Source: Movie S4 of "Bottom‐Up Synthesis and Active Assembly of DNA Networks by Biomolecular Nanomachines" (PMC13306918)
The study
The authors work with a cell-free system of purified components. Microtubules carry DNA primers and templates, and Φ29 DNA polymerase lengthens the tethered DNA by rolling circle amplification in a tube. These microtubules are then put into a flow cell coated with kinesin motor proteins, and ATP is added as fuel. The authors test what the motors do to the DNA.

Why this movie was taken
It is the time-lapse overview of many DNA-tethered microtubules together on the kinesin surface. The file opens with a title card. It is a single-panel confocal time series with merged channels: DNA is green, microtubules are red, and overlap looks yellow. Frames were captured every 19.33 s and are played at 7 per second; some file frames are repeats. In the assay, imaging starts immediately after ATP is injected, but no clock is printed and the movie's total real duration is not stated. No scale bar is given; microtubules in the study average about 7.4 µm long. The tubulin concentration and polymerase incubation time for this movie are not stated.

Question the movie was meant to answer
How, if at all, does the arrangement of the DNA on the surface change over time, and how does it relate to the microtubules?

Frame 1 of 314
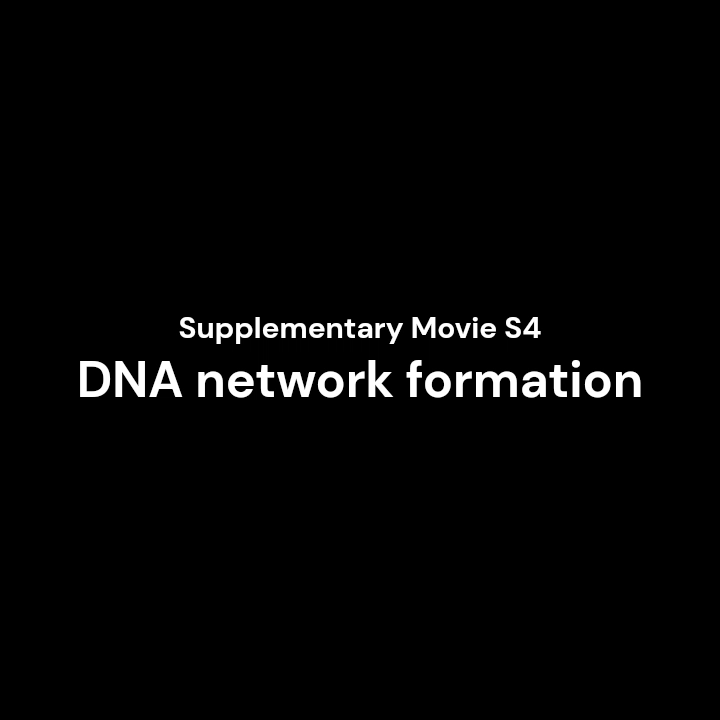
The system is a gliding assay in which microtubules haul DNA that was grown on them. Φ29 polymerase copies a circular template over and over while displacing the strand ahead of it, so each tethered primer becomes a long, repetitive, mostly single-stranded DNA. That polymer is flexible and coils up unless pulled. The kinesins are anchored to the flow cell, so when they hydrolyse ATP and step toward a microtubule's plus end, they push the filament along with its minus end leading. In other gliding assays kinesin-1 at saturating ATP moves filaments at roughly 0.5 to 1 µm/s. At that speed a 7.4 µm microtubule would travel more than its own length in the 19.33 s between captures, so individual filaments may be hard to follow.

The experiment asks what this pulling does to the DNA. It could ride along as compact cargo, break off, or be drawn out if part of it catches on the surface or on DNA carried by another microtubule. Crossing filaments could then link strands together.

This frame is only a title card, so it shows no DNA or microtubules and the starting state is still unknown. Its words, "DNA network formation", give the authors' conclusion, which the coming frames must support.

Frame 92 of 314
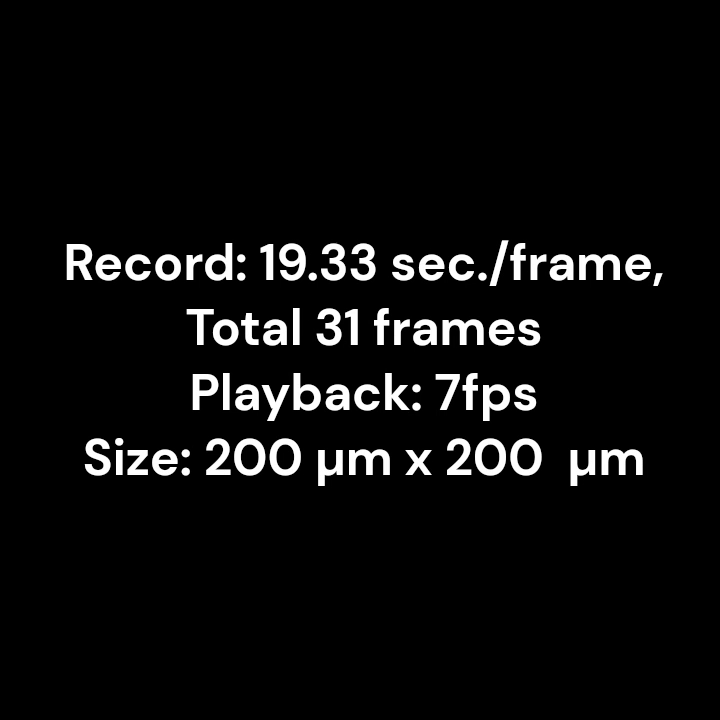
The motors and DNA are still unseen, because this is a second text card, but it sets the scale of the experiment. Thirty-one captures at 19.33 s span about 10 minutes, and the field is 200 µm wide, roughly 27 average microtubule lengths. If kinesin drives these filaments at the 0.5 to 1 µm/s known from other gliding assays, each could cover about 300 to 600 µm in that time, more than the field's width. That would give DNA carriers many chances to cross and snag one another, although tethered or entangled DNA could slow or stall them.

The scale also helps in judging any DNA strand that appears. Single-stranded DNA pulled nearly straight spans roughly 0.5 to 0.6 nm per nucleotide, so a 20 µm thread would need either one product of some 35,000 to 40,000 nucleotides or several shorter ones joined. Length alone would not separate these two.

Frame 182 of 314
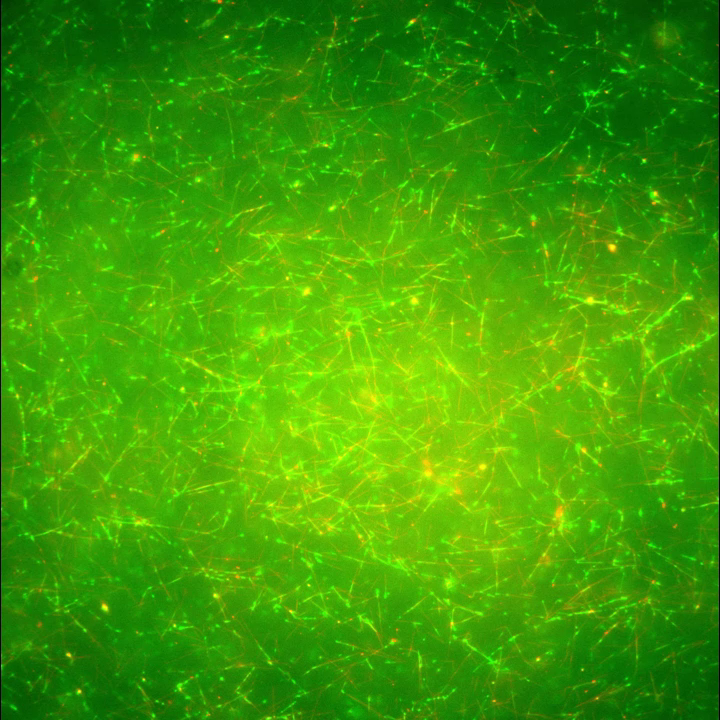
The kinesin surface now holds a dense, randomly oriented mat of microtubules, many with DNA still riding on them. By the playback rate this should be the first capture or very close to it, so it serves as the baseline. DNA signal runs along many filaments as short rods or rows of spots, as expected if the long products stay coiled near their tethers. The loading is uneven: some microtubules show little DNA, and some DNA spots have no visible filament, so they may be detached or stuck to the surface.

Crossings are already common, giving DNA on neighbouring filaments many chances to touch once motors move them. There is no field-wide DNA web yet, but a few DNA-rich lines and branched clusters, some around 20 µm long, exceed an average microtubule. They could be aligned filaments, pre-existing aggregates or DNA already drawn out just after ATP arrived; one frame cannot separate these or show gliding. The diffuse haze is probably unbound dye or out-of-focus DNA, brightened centrally by illumination.

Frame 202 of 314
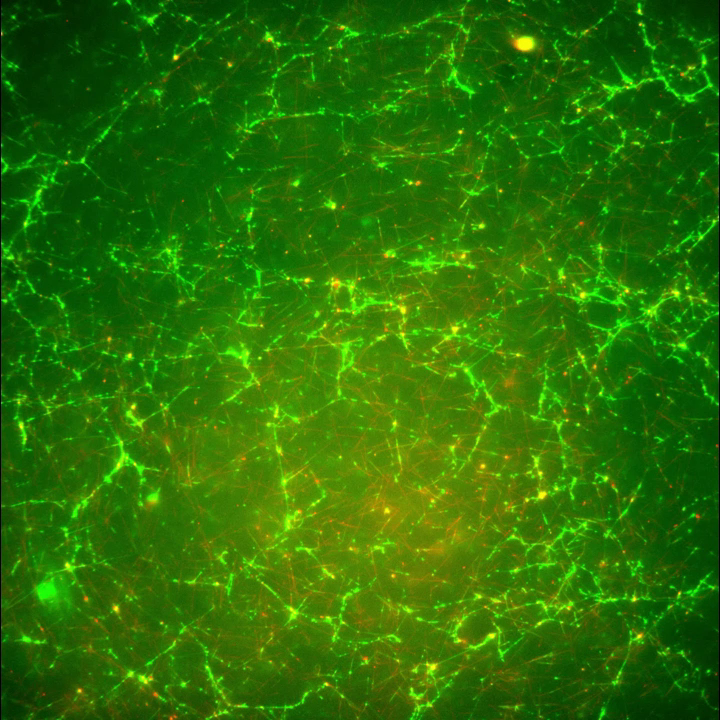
Within four capture steps, roughly 80 s, the DNA has gone from riding on individual microtubules to forming a branched web. The motors are probably gathering it: as kinesin drives DNA-loaded filaments past one another, their long, flexible products likely snag, and continued pulling draws them into shared strands. The first branches appear within one step, and several strands now run 30 to 60 µm, several microtubule lengths, and meet at bright Y-shaped nodes, suggesting many joined molecules under tension.

The web appears patchily, first near the upper right, then across the field. That first branched cluster largely persists while the surrounding filaments rearrange between captures, as gliding would produce, so part of the web is probably anchored. Many microtubules between strands now carry little visible DNA, which suggests DNA was stripped from them, though DNA-rich filaments may also have been captured into the web.

Gathering may not be the only source. In-focus DNA signal nearly doubles while the DNA haze dims by about a third, so DNA settling from the solution above, or a change in focus, may also contribute. Without an ATP-free comparison here, motor dependence remains an inference.

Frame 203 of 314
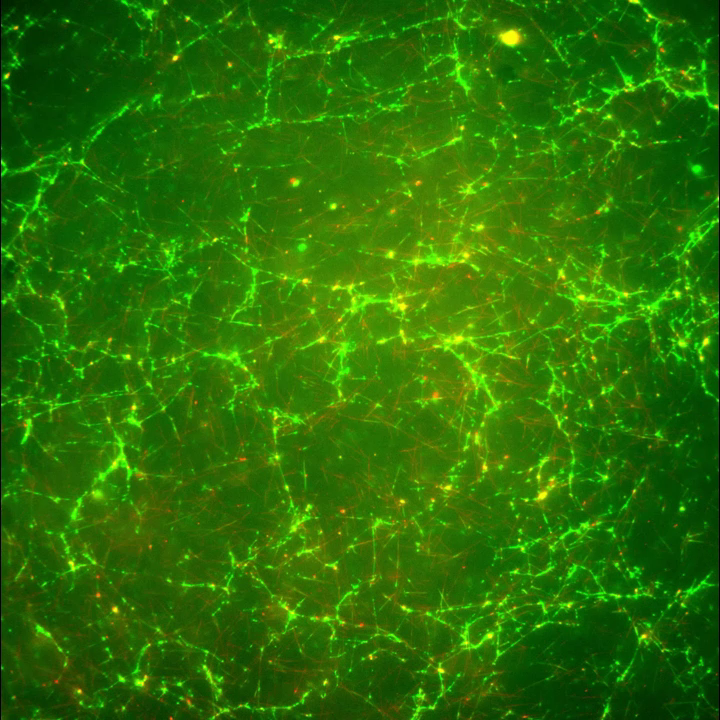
The DNA web is now behaving as a connected, load-bearing structure: over about 19 s its main junctions stay put while the microtubules among them are almost completely rearranged. At typical kinesin speeds, filaments could travel 10 to 20 µm in this interval, so junctions that hold to within a few micrometres are probably stuck to the surface or balanced by opposing pulls.

The web is still gaining links. In the lower centre, a thin, straight DNA strand about 15 µm long now joins a persistent branch to a small cluster. A similar cluster lay several micrometres closer before, so a motor-driven filament may have dragged it away and drawn out the strand, although two captures cannot prove it is the same cluster. Elsewhere, gaps between DNA spots have filled, making several strands more continuous.

The brightest haze has moved from lower to upper centre, so I should correct my earlier illumination explanation: drifting out-of-focus material is likelier.

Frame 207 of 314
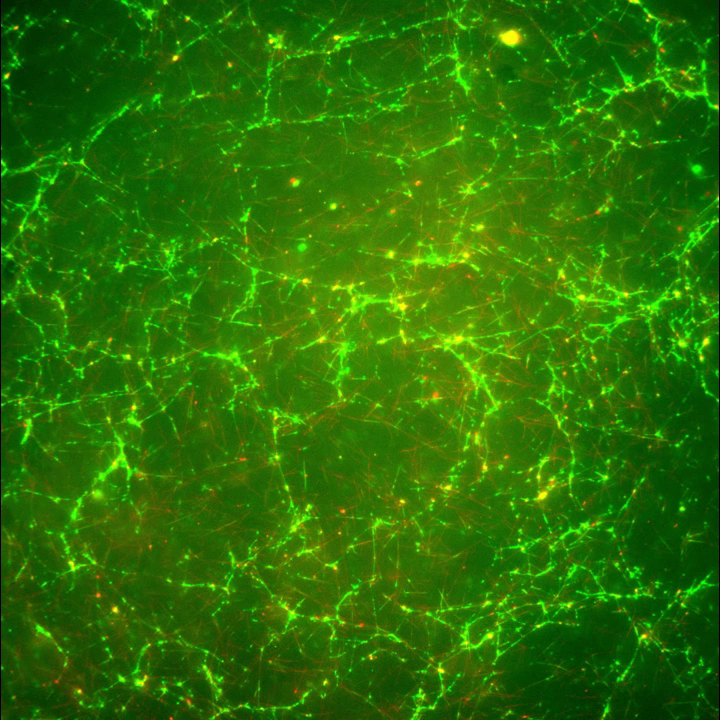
The system shows no new activity here: every DNA junction and even the thin, fast-moving microtubules keep the same positions, so this is almost certainly one capture repeated in the file. It therefore isn't evidence that the kinesins have stalled or that the web has set.

The held capture does qualify my earlier description of the web as load-bearing. Some DNA strands run straight between junctions, as expected if microtubules pull on them, but others bend or arc, especially near the lower edge. Tension is therefore probably uneven, with slack strands or strands pinned to the surface at several points along their length. Many strands are also beaded, with bright DNA spots joined by fainter stretches. This would fit coiled products linked by partly drawn-out DNA, although DNA spots on microtubules lined up end to end could look the same at this resolution.

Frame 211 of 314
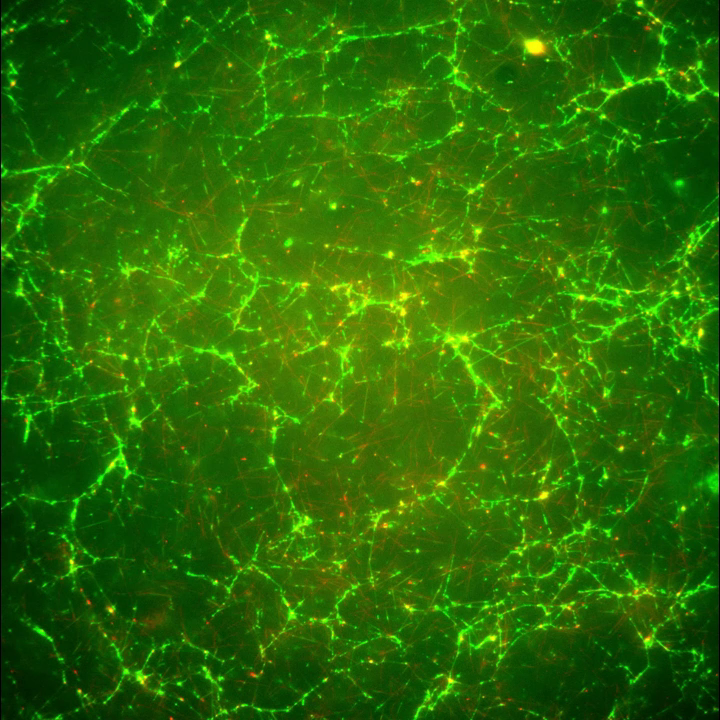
The DNA web is consolidating: in this single capture step of about 19 s, broken rows of spots became longer, more continuous strands. Below the central junction, scattered DNA spots have joined into a beaded strand that curves away for roughly another 45 µm. Near the left edge, a thick branch now bends down to a cluster it previously stopped short of, and side strands have linked to it.

Kinesin is probably still supplying the work, since the thin microtubules are rearranged again while most junctions hold. Filaments carrying leftover DNA likely snag on existing strands and add their load, which would also explain the clearer, DNA-poor openings between branches. Focus or fading haze could sharpen that contrast, but would not reposition the spots.

Growth is not uniform: a clump near the centre has thinned, so DNA is probably redistributed as well as gathered. The new curves suggest that side pulls or surface attachments, not just end-to-end tension, shape the strands.

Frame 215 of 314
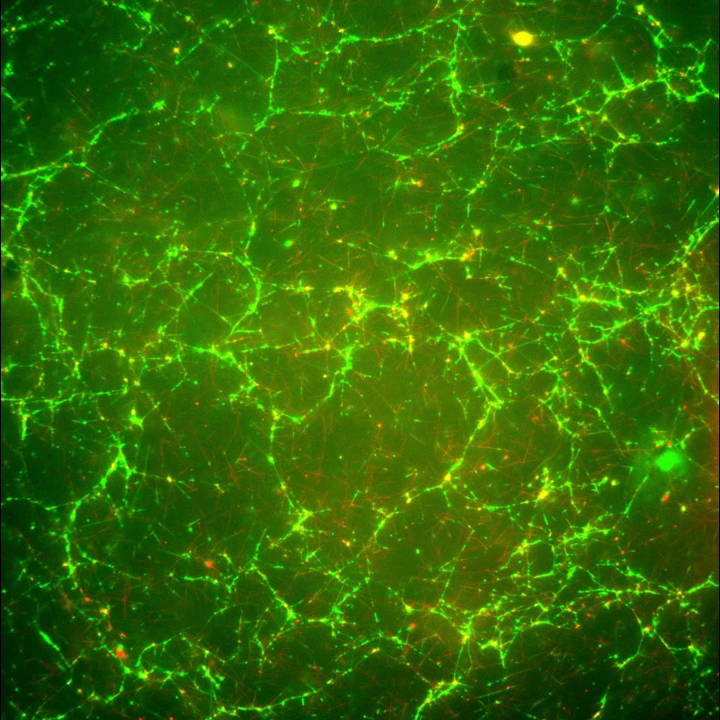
The DNA web is closing into loops: in this one step of about 19 s, separate branches joined end to end. Left of centre, a descending strand that had stopped short now reaches the branch below it. The strand from the central junction fills in toward the lower cluster, while another arc links two formerly separate pieces. Gliding filaments probably dragged DNA-bearing ends into contact, where entanglement held them.

Junctions are not all fixed. Near the upper left, a connecting strand straightened as its lower node shifted a few micrometres, as expected if pull on a mobile node took up slack. Some links also weakened: the arc near the right edge lost its continuity with the neighbouring cluster, so strands probably slip or break as well as join.

A large, blurred DNA clump moved inward by about 12 µm from that edge. It may be gliding cargo or drifting above the surface; its blur favours the latter, so it need not belong to the web.

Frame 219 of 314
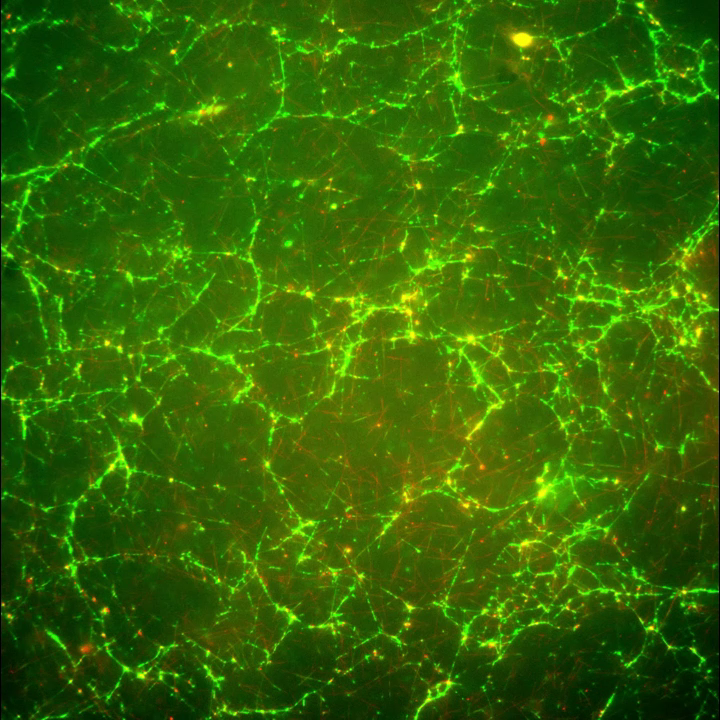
The web is now remodelling under load, losing links as well as gaining them in one capture step of about 19 s; the later frames repeat that capture. The long strand descending from the junction right of centre has parted midway. Its upper remnant stays straight and rich in overlapping microtubule signal, and the lower end now belongs to a more continuous arc toward a neighbouring cluster. Opposing pulls from filaments probably exceeded what the tangled DNA could hold, so it slipped or snapped, though departure of a DNA-carrying filament would look similar.

Near the upper left, a kinked branch has straightened into a line roughly 50 µm long, as expected when slack is pulled out. Near the lower left, a beaded strand of about 30 µm has appeared.

The blurred clump has left its earlier place, and a diffuse one lies beside that cluster, about 30 µm away. If it is the same clump, it moved faster than typical kinesin gliding, which supports drift above the surface.

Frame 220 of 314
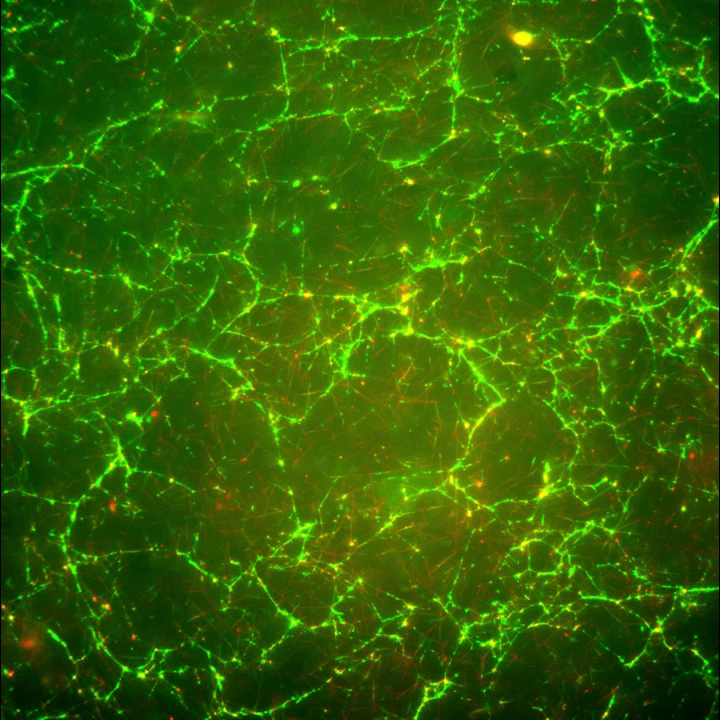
The DNA web is repairing gaps about as quickly as it opens them, again within one capture step of about 19 s. The strand right of centre that had parted is continuous again, now bowing down to the lower arc. This corrects my emphasis on snapping: its upper part and kink held position, so a DNA-carrying filament leaving, and others filling the gap, is at least as likely. Smaller fragments in the upper centre have also joined into a smooth arc reaching the vertical branch, and scattered strands at lower right have closed a loop roughly 10 µm across.

Tension looks transient. The branch near the upper left that had straightened is kinked again and thinner, while the strand left of lower centre has lost its middle section.

The diffuse clump is gone from the cluster, which remains sharp in place; similar haze now lies about 45 µm away. If it is the same object, over 2 µm/s again favours drift above the surface.

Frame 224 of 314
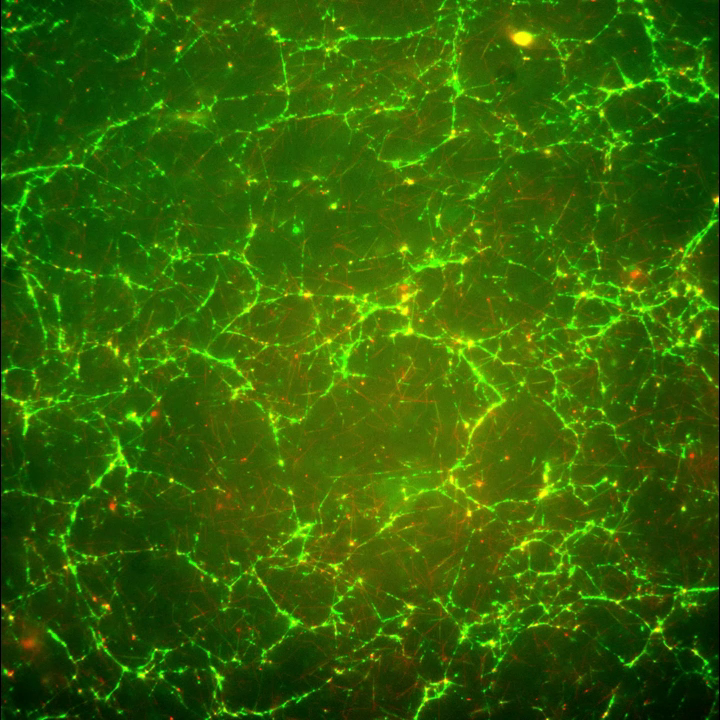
The system shows no new activity: the DNA junctions, the beaded strands and even the thin gliding microtubules all stay in place, so this is the same capture held in the file. It says nothing about whether kinesin has slowed or the web has settled.

The held capture does show how the two components are now arranged. With the haze subtracted, about half of the DNA branch area carries clear microtubule signal, roughly ten times what chance overlap would give. Drifting DNA clumps seen in other captures show almost none, so DNA signal leaking into the microtubule channel cannot explain it. The overlap is patchy, strongest at nodes and beads and weak along some thick DNA stretches. Meanwhile many other microtubules lie across the DNA-poor openings, in varied directions and with little DNA. The web is therefore probably a composite: DNA pulled off or drawn out between filaments, with many microtubules or tubulin-rich pieces trapped in it, while the rest remain free to glide.

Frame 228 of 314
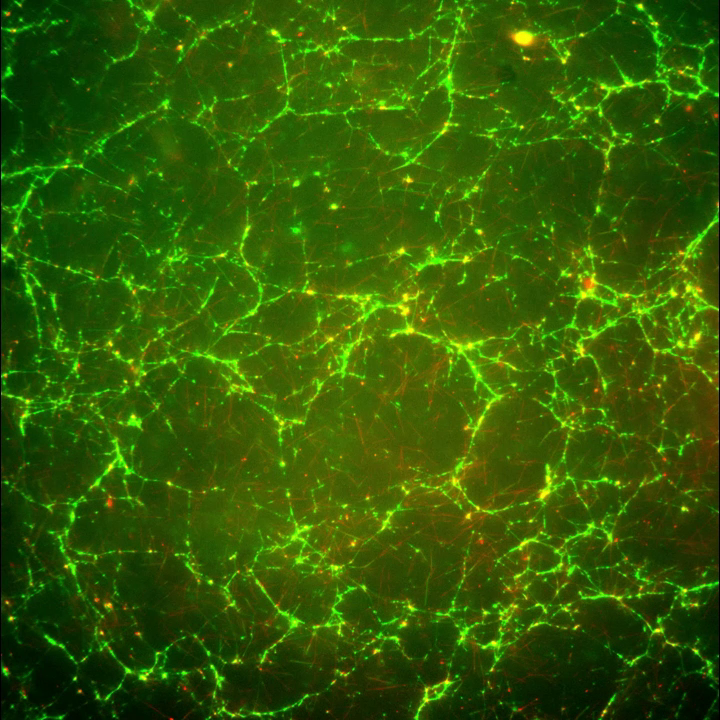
The DNA web is pulling loose strands into shared junctions, again in one capture step of about 19 s that the file then holds. Right of centre, several beaded strands have drawn together into a star-shaped node, with a new straight strand running from it toward the bright cluster below. The neighbouring arc into that cluster has also become smooth and continuous, so together they nearly close a large loop.

In the upper centre, a descending strand that ended just short of a crossing one now meets it at a Y-shaped junction. The crossing strand bends toward it, as expected if linked, flexible DNA strands pull on one another. The long vertical branch nearby has lost its sharp bend, which suggests slack was redistributed.

The microtubules in the openings are rearranged, so kinesin is probably still supplying the force. A microtubule-rich clump now overlies a DNA node about 13 µm from where a similar one lay. That would fit gliding speed, but drift or a different clump remains possible.

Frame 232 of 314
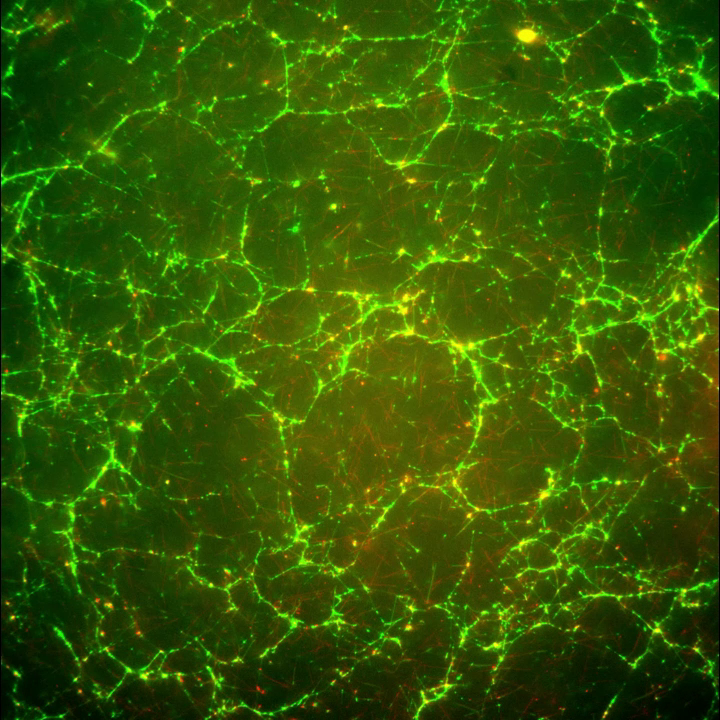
The DNA web is bridging the gaps between its branches and enclosing larger cells of open surface, again in one capture step of about 19 s that the file then holds. Left of centre, a short strand hanging from a junction now reaches the cluster below, crossing a gap of roughly 18 µm. At right, a descending strand closes a similar gap to the node beneath it. Both bridges are beaded, as expected if several DNA-carrying filaments snagged in series, although one strand drawn out between spots is also possible.

Links are lost too: the thin strand leaving the Y-shaped node at lower left has broken into a short remnant, while the strand below it has become more continuous. Near the upper right edge, a small loop has drawn into a compact bright node, probably by inward pulling. The microtubule-rich clump has left the node it overlay, while the DNA there persists, so it was probably passing rather than holding that junction together.

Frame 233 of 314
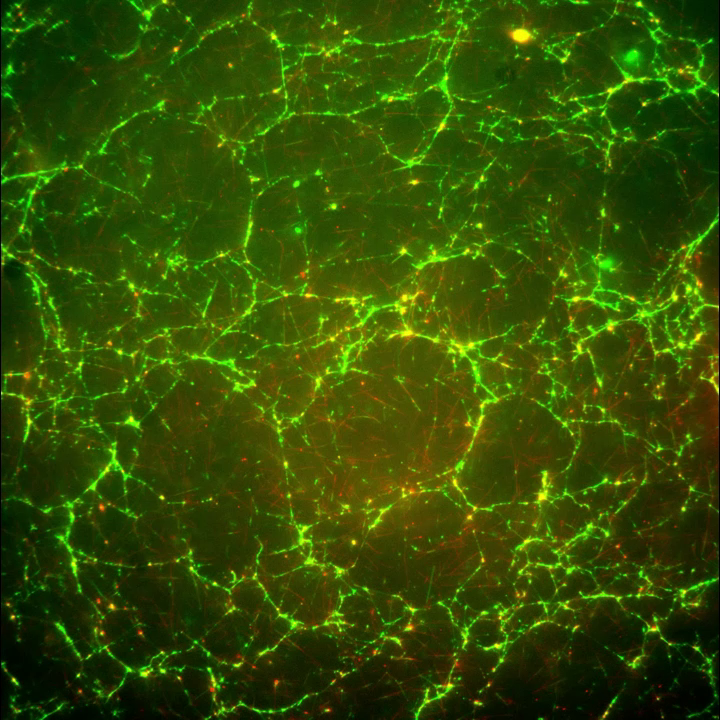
The DNA web is exchanging links around a framework that mostly holds, within one capture step of about 19 s. Right of centre, the arc bounding the large loop gains a beaded side bridge of roughly 13 µm to a neighbouring strand, making a branched junction. Left of centre, an upright strand that ended freely now reaches the node above and bends into a new side arc. At lower left, the strand that had shrunk to a remnant extends from its Y-shaped node again. Microtubules in the openings are rearranged, so gliding filaments probably keep delivering DNA to ends that remain sticky through entanglement.

The two recent bridges fare differently: the left one persists, while the right one has thinned and lost spots, so links probably last only when enough DNA accumulates. The link beyond the tip of an upper-left branch has also opened.

Two blurred, DNA-rich clumps appear at right, probably drifting above the surface.

